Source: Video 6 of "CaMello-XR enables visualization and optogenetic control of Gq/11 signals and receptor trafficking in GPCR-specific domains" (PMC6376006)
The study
The authors built CaMello, a light-activated Gq/11-coupled receptor (mouse melanopsin) carrying mCherry and the calcium sensor GCaMP6m. CaMello-5HT2A also carries the C-terminus of the human serotonin receptor 5-HT2A, intended to target it to that receptor's domains. They test the constructs in cell lines, cultured slices and mice.

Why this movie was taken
It compares local calcium signals in neurons of rat visual cortex slice cultures. The three panels are animated 3D surface plots, not direct images: CaMello (left), CaMello-5HT2A (middle) and full-length 5-HT2A receptor tagged with GCaMP6m (right). The first two are activated with blue light (476 + 495 nm), the third with the agonist TCB-2 (20 µM, in the bath). Height and colour show GCaMP6m signal (purple low, red high); each panel has its own colour scale. The floor axes have no stated units. Recordings lasted 90 s, with images 0.5 s apart, in CNQX and TTX to block network activity. No clock or scale bar is shown.

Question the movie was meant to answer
Where in the neuron, and when, does calcium change on activation of each receptor, and do the three differ?

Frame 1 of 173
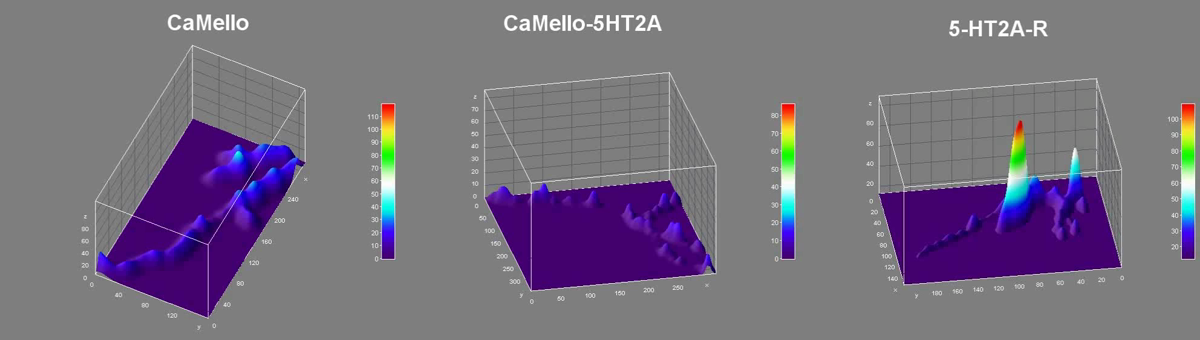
Each panel maps neurites of a cortical neuron in which a Gq/11-coupled receptor carries its own calcium sensor, so GCaMP6m reports calcium close to wherever the receptor sits. Once activated by light (melanopsin in the CaMello constructs) or by TCB-2 (the 5-HT2A receptor), such receptors normally drive phospholipase C-β to make IP3, which opens IP3 receptors on the endoplasmic reticulum and releases stored calcium; pumps then clear it. TTX stops sodium spikes and CNQX blocks AMPA/kainate transmission, so the test is mainly of the neuron's own signalling and of whether the 5-HT2A tail changes its location.

The companion flat recordings of the same cells (Supplementary Videos 3–5) show that the bright cell bodies are left out, so empty floor is not measured low calcium. CaMello's ridge is one long dendrite, its isolated end lying far from the cell body, and the far stretch is a side branch near the cell body. CaMello-5HT2A's row is one dendrite running from its tip toward the cell body. Its cluster holds at least two others: a rear neurite that joins a thick trunk and a front dendrite that leaves the cell body. In 5-HT2A-R, the thin process and the domain next to it are the distal and middle parts of one dendrite; the opposite side is separate dendrites.

At the start, signal is low in both CaMello neurons. The tall peaks in the 5-HT2A-R panel cannot be used: this one plot is a stray copy of the plot at frame 12. Blue light that excites GCaMP also activates melanopsin, so the CaMello panels may not show a true dark baseline.

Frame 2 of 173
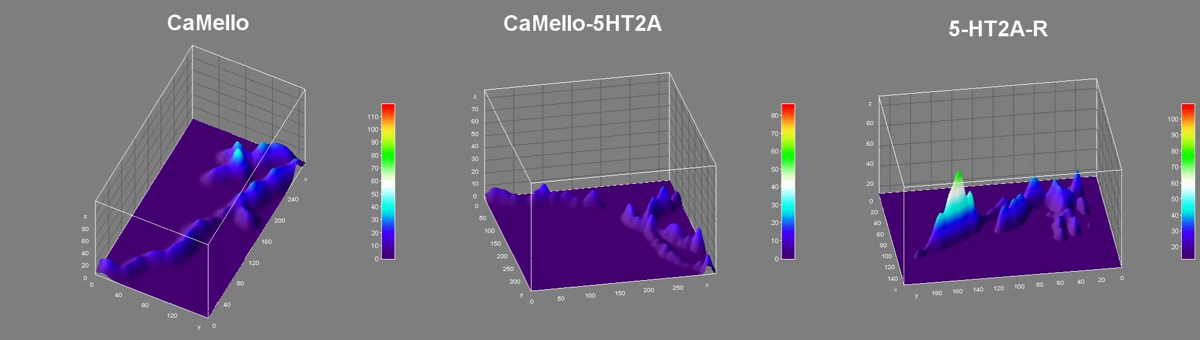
The 5-HT2A-R neuron has raised calcium in the distal part of one dendrite: the thin process carries a broad peak at roughly 60% of the scale, while the dendrite's middle segment and the separate dendrites on the opposite side stay low. The companion recording of this cell (Supplementary Video 5) shows the same distal stretch already bright in the first image and the middle segment at rest. The apparent collapse of the first frame's peaks is therefore not a biological event, and the start of this distal response is not seen.

Local opening of IP3 receptors in that stretch of endoplasmic reticulum is a probable cause, with agonist already in the bath. Calcium entry that TTX and CNQX do not block is possible, and so is dense tagged receptor, since one usable frame cannot separate sensor amount from calcium. Agonist timing is not shown, so spontaneous events cannot be excluded.

Both CaMello neurons stay low, with only small changes in their mounds and no clear light response yet.

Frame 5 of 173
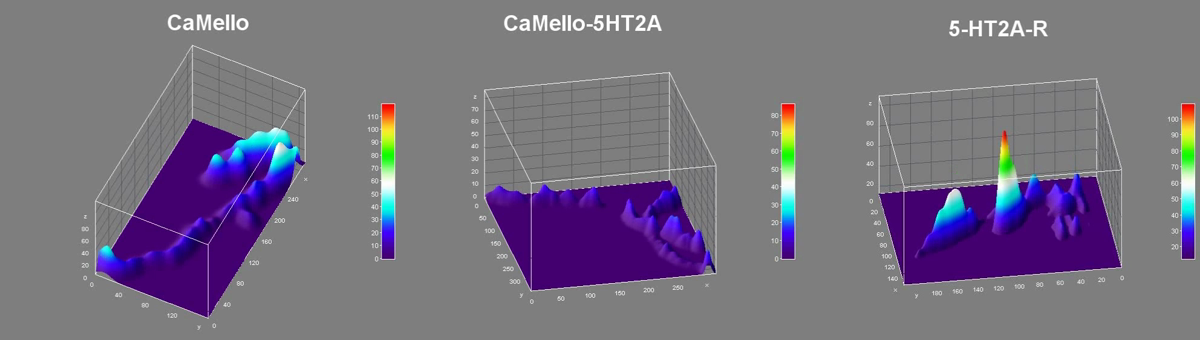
CaMello now gives its first rise well above the earlier small changes. Calcium climbs at one spot in frame 4, and by frame 5 it is up along that whole far stretch, on the adjoining part of the long dendrite near the cell body, and at the dendrite's distal end. The middle of the dendrite stays low, so a single wave travelling along it is unlikely. Light acting on receptors throughout the neuron, with some stretches of store releasing more readily, is a probable cause, though one raised frame cannot yet show a sustained response.

In 5-HT2A-R, calcium in the distal process stays high through frame 4, then falls by about a third by frame 5, which shows that its peak was calcium and not simply dense receptor. As it falls, a spot on the middle segment of the same dendrite, flat until then, jumps to near the top of the scale in one half-second step. Release has thus shifted toward the cell body. Calcium-assisted opening of the next group of IP3 receptors would fit, but independent release or calcium entry remains possible.

CaMello-5HT2A shows no lasting change; one mound rises briefly and falls back.

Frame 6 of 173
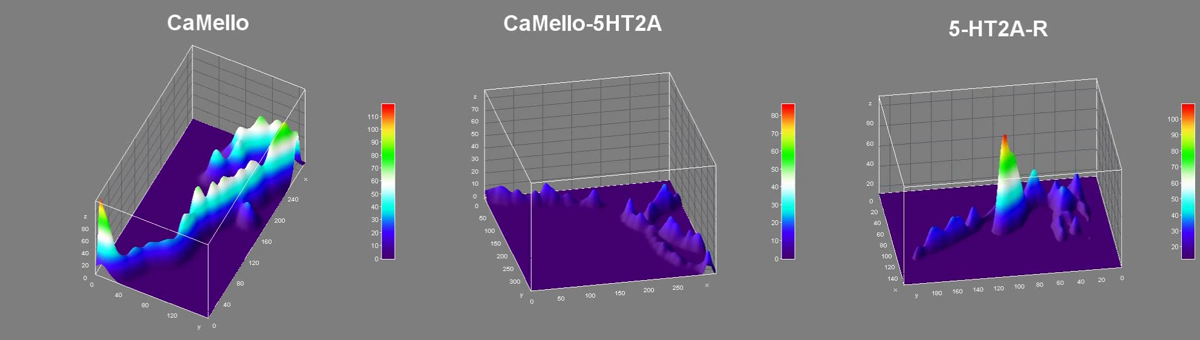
CaMello's rise is now a neuron-wide response: calcium is up for a second frame and climbs further, filling in most of the long dendrite that was low half a second ago. The companion recording (Supplementary Video 3) shows the cell body and its other dendrites, which are not plotted here, rising steeply in the same half second. The rise is uneven. The dendrite's distal end surges to near the top of the scale, the half adjoining the far stretch rises to mid-scale with several separate crests, and the portion between them rises only slightly. Calcium release may have spread along the dendrite from the far stretch, while the distal end probably released on its own. Staggered release from stores under light-activated receptors would look similar, and dense receptor could exaggerate the crests.

In 5-HT2A-R, the distal process returns to low mounds, so its event lasted at least about 2 s, with its start unseen; GCaMP6m's slow decay may stretch that. The peak on the middle segment stays high, so the two sites clear separately.

CaMello-5HT2A still shows no clear response.

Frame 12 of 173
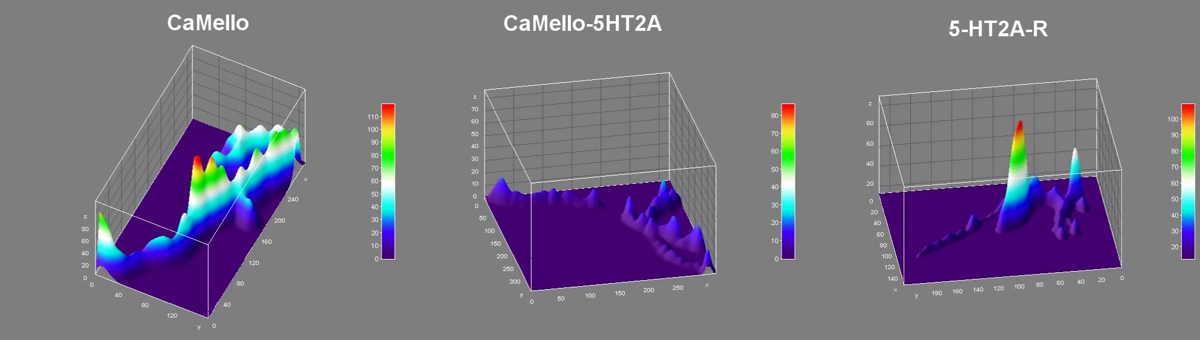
CaMello's response settles into a sustained, uneven plateau. The ridge segment bordering the low middle surges to near the top of the scale within about half a second and stays there for about 2.5 s, while the far stretch and adjoining ridge remain raised. Continuing light probably keeps receptors making IP3, so release or calcium entry balances clearance. The isolated end falls partway, then holds. The middle rises only modestly, so any wave along the ridge weakens there; sparse stores or little receptor could explain this.

In 5-HT2A-R, the tall peak splits into two summits that decline over about 1.5 s. The summit farther from the thin process then regrows, pauses, and surges near the top of the scale, as a separate site beyond it climbs to mid-scale. Active release thus shifts within one domain and recruits another, perhaps because the first spot is refractory. The thin process stays mostly low.

CaMello-5HT2A shows only a slight late lift in one mound.

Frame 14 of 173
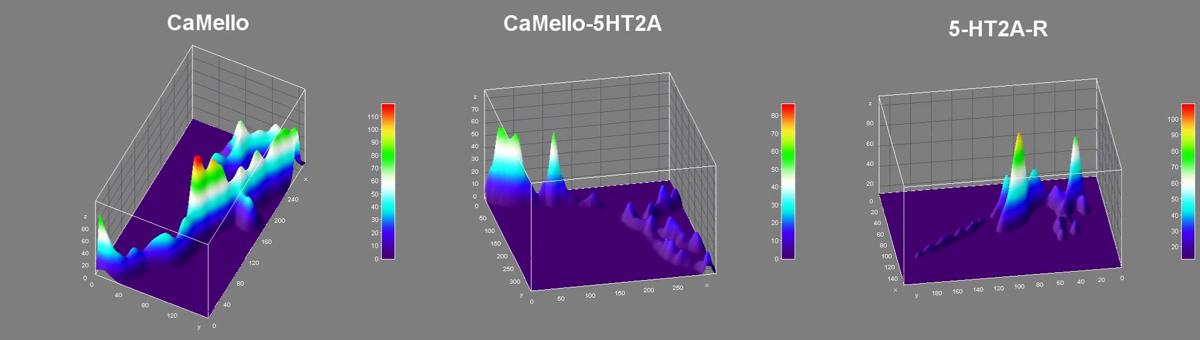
CaMello-5HT2A now gives its first clear calcium response, confined to one end of its row of mounds. Two adjoining spots jump to mid-scale within about half a second, then climb and broaden. The next mound along lifts slightly during that first jump, then surges to a similar height half a second later. Calcium-assisted opening of IP3 receptors, jumping between release sites across a low gap, could explain this sequence, as could staggered release under common illumination. The rest of the row and the separate cluster stay low, unlike CaMello's neuron-wide rise. The 5-HT2A tail may restrict signalling to certain domains, but local differences in stores or light could do the same. The later start says little about receptor speed without marked light onsets.

In 5-HT2A-R, the tall peak starts to fall while the site beyond it climbs further and a small shoulder appears toward the thin process, so activity is still shifting between sites. CaMello holds its plateau.

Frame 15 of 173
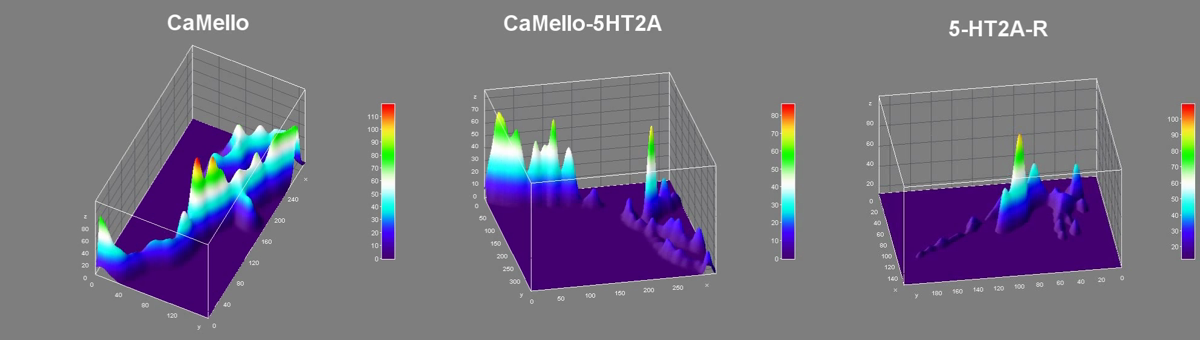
CaMello-5HT2A's calcium response now reaches both parts of the neuron in view, though still as discrete hotspots. In the row, the spots already active climb a little, and new crests rise to mid-scale on both sides of the single peak, filling the low gap toward the row's end. Calcium from the active sites probably helps neighbouring IP3 receptors open, although light-driven release on a slightly later schedule would look similar. In the separate cluster, one mound surges from low to near the top of the scale within about half a second, while the row's last mound and most of the cluster stay low. A wave crossing between them is therefore unlikely, and independent release or calcium entry fits better. My earlier confinement to one end of the row was only a first stage.

In 5-HT2A-R, the site beyond the tall peak drops sharply, while the peak holds and its flanks rise, so the sites clear independently. CaMello's plateau persists.

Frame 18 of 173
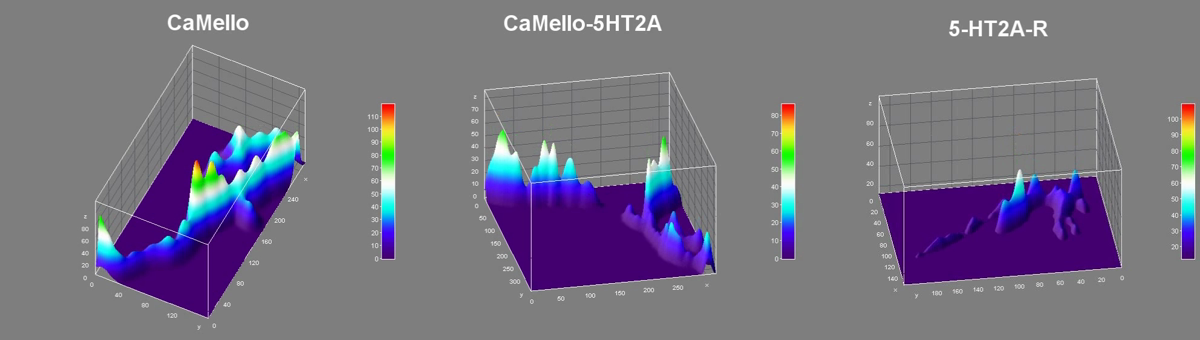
In CaMello-5HT2A, calcium release now spreads within the separate cluster. The hotspot that surged first peaks at the top of the scale, then falls to mid-scale within about 1 s. As it falls, the sites behind it rise in turn, and the farthest becomes the tallest. This order suggests a short calcium wave, with each IP3-receptor site triggering the next while the first inactivates or its local store runs down. Staggered release under light is less likely but possible. Mounds farther along the cluster also lift modestly about 1 s after the surge and stay up, so recruitment is widening.

The row declines slowly from its peak, although its last mound lifts slightly. Light timing is not shown, so this fall could reflect either receptor or IP3-receptor desensitisation, or less light.

In 5-HT2A-R, the tall peak falls by about half over 1.5 s after its near flank briefly rises, and no new site takes over. CaMello's plateau persists, making it the steadiest of the three.

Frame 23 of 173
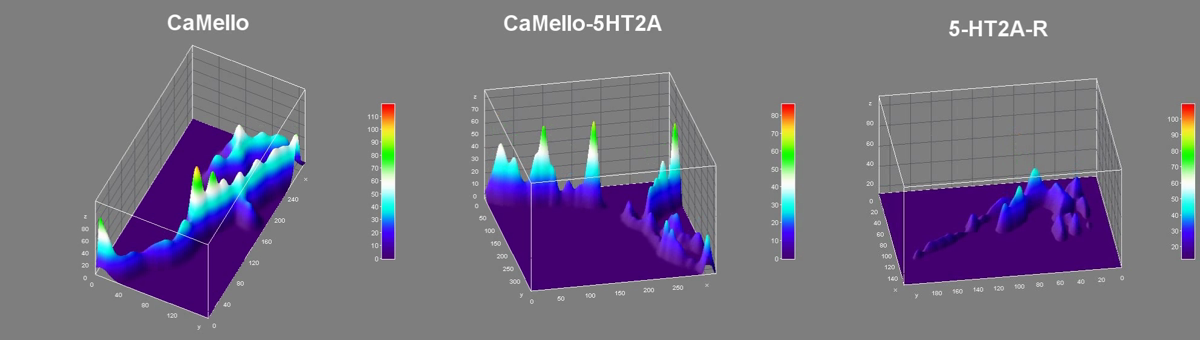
CaMello-5HT2A fires a second, more selective round of calcium release along its row while the wave in the cluster advances again. The row's end hotspot falls, then steadies, while the middle pair dips for about 1 s before surging again, with one summit ending taller than before. The mound beyond keeps fading, yet the last mound, nearest the cell body and low through the first round, edges up and then shoots up in one step. This renewal argues against a general loss of light or receptor activity as the cause of the row's decline. Local recovery and refilling of stores is more likely. The fading mound between the two surges suggests independent triggering, perhaps as IP3 and calcium reach threshold.

In the separate cluster, a site still low at frame 18, one step farther back, jumps to mid-scale within half a second and becomes the tallest about 1 s later, while the previous tallest holds for about 2 s and then falls. The release front is thus still moving along this neurite, and in the companion recording (Supplementary Video 4) that direction is toward the thick trunk near the cell body. Calcium-assisted opening of successive IP3-receptor sites remains the best fit.

In 5-HT2A-R, the old peak keeps falling; the mound beside it only flickers, so no site clearly takes over. CaMello's plateau sags only slightly at its highest crests.

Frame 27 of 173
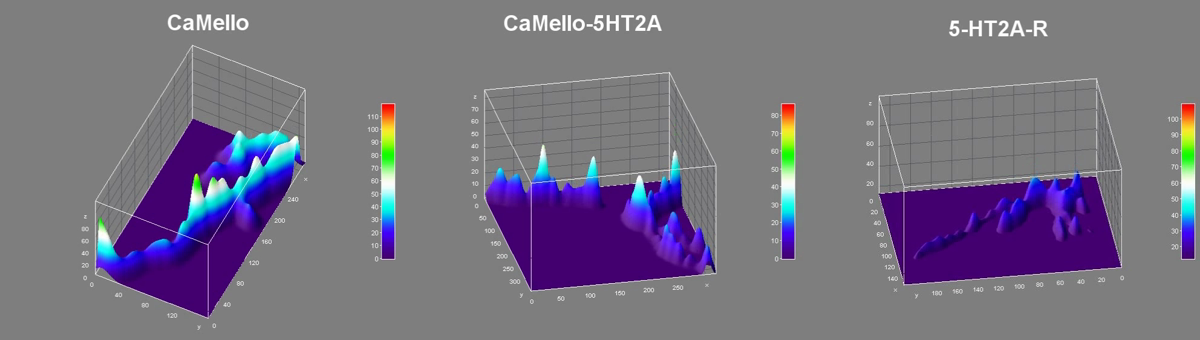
CaMello-5HT2A's second round of release dies down while a new site ignites in the cluster, on the front dendrite that leaves the cell body. All the row's hotspots fall over about 2 s, including the last mound that had just surged, so clearance now outpaces release there. In the cluster, the farthest rear site dips, briefly recovers, then falls. The nearly silent front stretch nearest the row lifts slightly for about 1 s, then jumps to mid-scale in one step. That fits slow priming by IP3 or calcium until the IP3 receptors recruit one another. The fading hotspots lie on other dendrites, and the companion recording shows the cell body between them unchanged, so a relayed wave is not evident, though a spread too small to raise the cell body's bright signal, or calcium entry, remains possible. Since a fresh site fires as others fade, the row's decline probably reflects local exhaustion or inactivation.

In 5-HT2A-R, calcium returns close to its low baseline, apart from a small rise on the side away from the thin process that shrinks within about half a second.

CaMello's plateau persists but sags slowly at its crests, perhaps through partial desensitisation or store depletion.

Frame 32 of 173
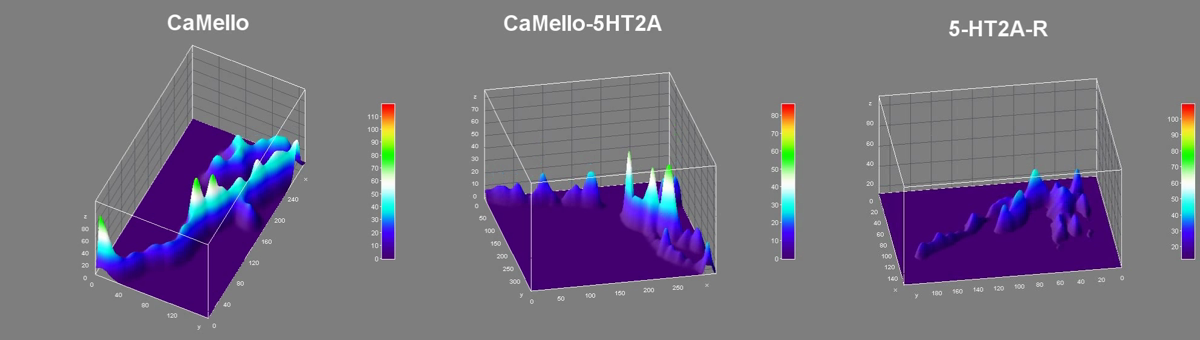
CaMello-5HT2A's new release site becomes the centre of a local calcium wave on the front dendrite of the cluster. The first hotspot broadens, then divides into three summits within about 1 s. The original, middle summit then declines while its two neighbours, one toward the cell body and one away from it, grow; in the last half second a site farther out along the dendrite leaps from a low mound to a similar height. This spread in both directions fits calcium-induced IP3-receptor opening, with the first site probably inactivating or running down its store as its flanks fire. Independent staggered release remains possible. The rear neurite and the row keep fading, so the neuron has shifted its release to a fresh domain, supporting local exhaustion over a general loss of drive.

In 5-HT2A-R, calcium stays low throughout, with no rise beyond the usual flicker of its mounds.

CaMello's plateau persists and sags slowly; small changes between its crests are no larger than its frame-to-frame jitter.

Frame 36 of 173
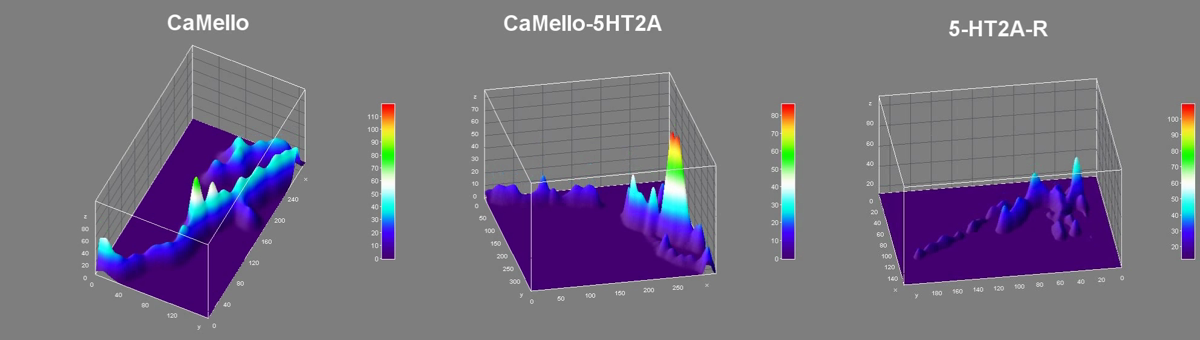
CaMello-5HT2A concentrates its release at the front-dendrite site that had just been recruited, giving its largest response so far. Calcium there reaches the top of the scale within about 1 s, broadens, then stays high for at least another second. The first cluster hotspot peaked and fell within about 1 s, so this site's release, or calcium entry, matches clearance for longer. GCaMP6m's slow decay may prolong the signal, and a capped scale could hide further rise. The earlier flanking summits fall unevenly as it grows. The next mound farther out begins to lift only in the last image, so whether the wave continues is still open. The row also keeps fading.

In CaMello, the plateau keeps declining slowly. Its isolated end dips in the last image, but by no more than the signal often jumps from one image to the next, so this is not yet a loss of response there.

In 5-HT2A-R, a site on the side away from the thin process climbs modestly over about 1.5 s.

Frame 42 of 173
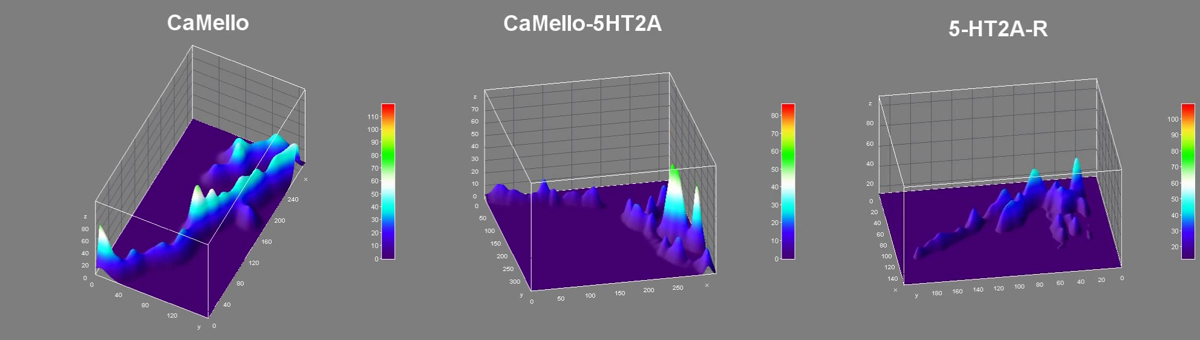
CaMello-5HT2A's wave moves one site farther out along the front dendrite, away from the cell body. The mound beyond the tall hotspot, which had just begun to rise, jumps to mid-scale in the next half second and peaks about 1 s later while the tall hotspot is still high. That order fits calcium from the active site helping primed IP3 receptors next door to open, though separately timed release or calcium entry remains possible. The tall hotspot stays near the top of the scale for about 1.5 s more, then falls by roughly a third as clearance overtakes release. The earlier flanking summits sink to low mounds, and the row stays quiet.

CaMello's plateau persists a little lower than before. Its isolated end rebounds at once, confirming that its dip was a one-image fluctuation; the tallest crest also jitters from image to image, too fast to read as separate cycles of calcium release.

In 5-HT2A-R, the site away from the thin process peaks at mid-scale and falls back within about 2 s, with no lasting spread.

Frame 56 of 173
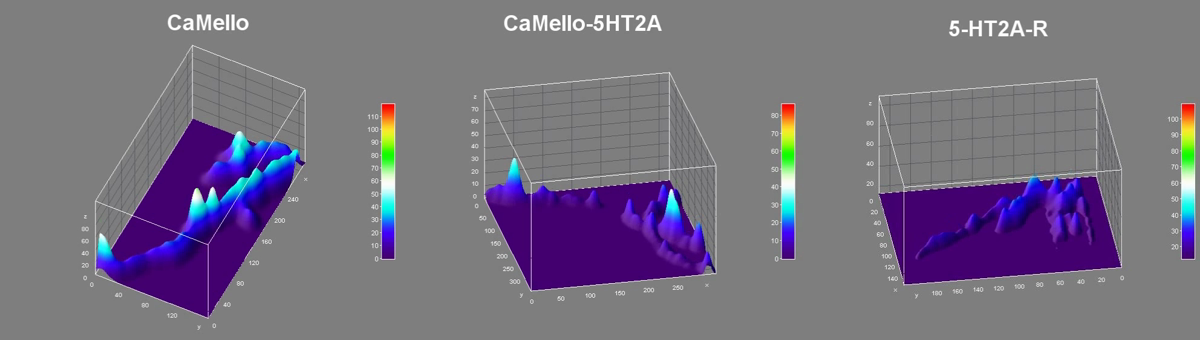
CaMello-5HT2A reignites a site in the row that had been quiet while its largest cluster response winds down. Calcium near the row's end away from the cluster, the outer part of that dendrite, jumps from a low mound to mid-scale within about 1 s, after at least 6 s of low signal. Stores and IP3 receptors there have probably recovered, which fits local exhaustion better than lost drive, though calcium entry remains possible. In the cluster, the mound reached last by the wave fades within about 1–2 s, but the tall hotspot declines in two stages: after falling to roughly half its peak by about frame 45, it holds near that level for about 4 s before sinking further. Such a shelf is not what GCaMP6m decay alone would give, so some release or entry probably continues there.

CaMello's plateau persists. Its isolated end and crests jitter from image to image, but no domain shows a change that lasts several images.

In 5-HT2A-R, the recent site returns to low mounds; later small rises fade without a surge.

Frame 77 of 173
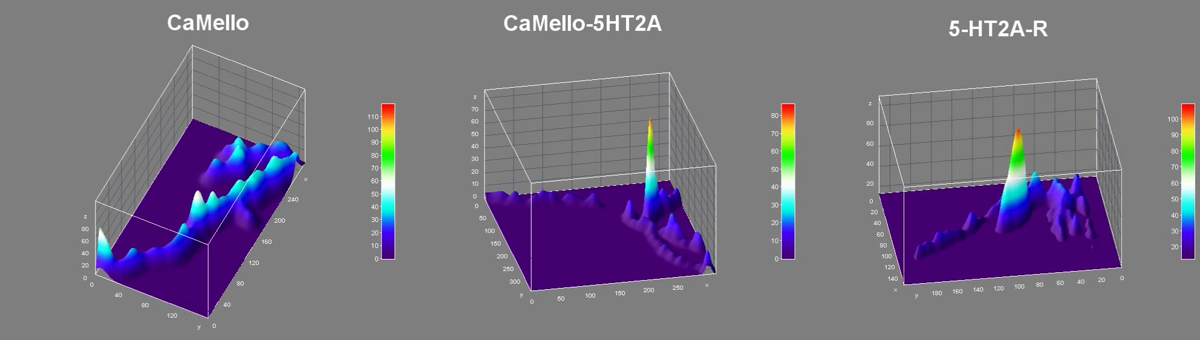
The 5-HT2A-R neuron returns to strong, local calcium release after about 25 s with only weak or moderate activity, so the earlier weakening was not lasting run-down. A site away from the thin process surges, falls to mid-scale, then surges higher with two summits about 1.5 s later. Within another 2 s it is back to low mounds, and the domain adjoining the thin process has shot to near the top of the scale. These domains lie on separate dendrites and the mound between them barely changes, so IP3-receptor sites that have recovered and refilled probably fired independently, although calcium entry or a wave through the unplotted cell body remains possible.

In CaMello-5HT2A, the row's hotspot and the cluster's tall one both fade over about 5 s, leaving the neuron quiet for several seconds. A narrow peak then leaps near the top of the scale on the cluster's rear neurite, at the very spot that fired first in the cluster at about 7 s and started the wave toward the trunk, again fitting recovery of a local store. It is not the front-dendrite site that started the larger wave at about 13 s.

CaMello keeps its plateau, with only image-to-image jitter in its crests.

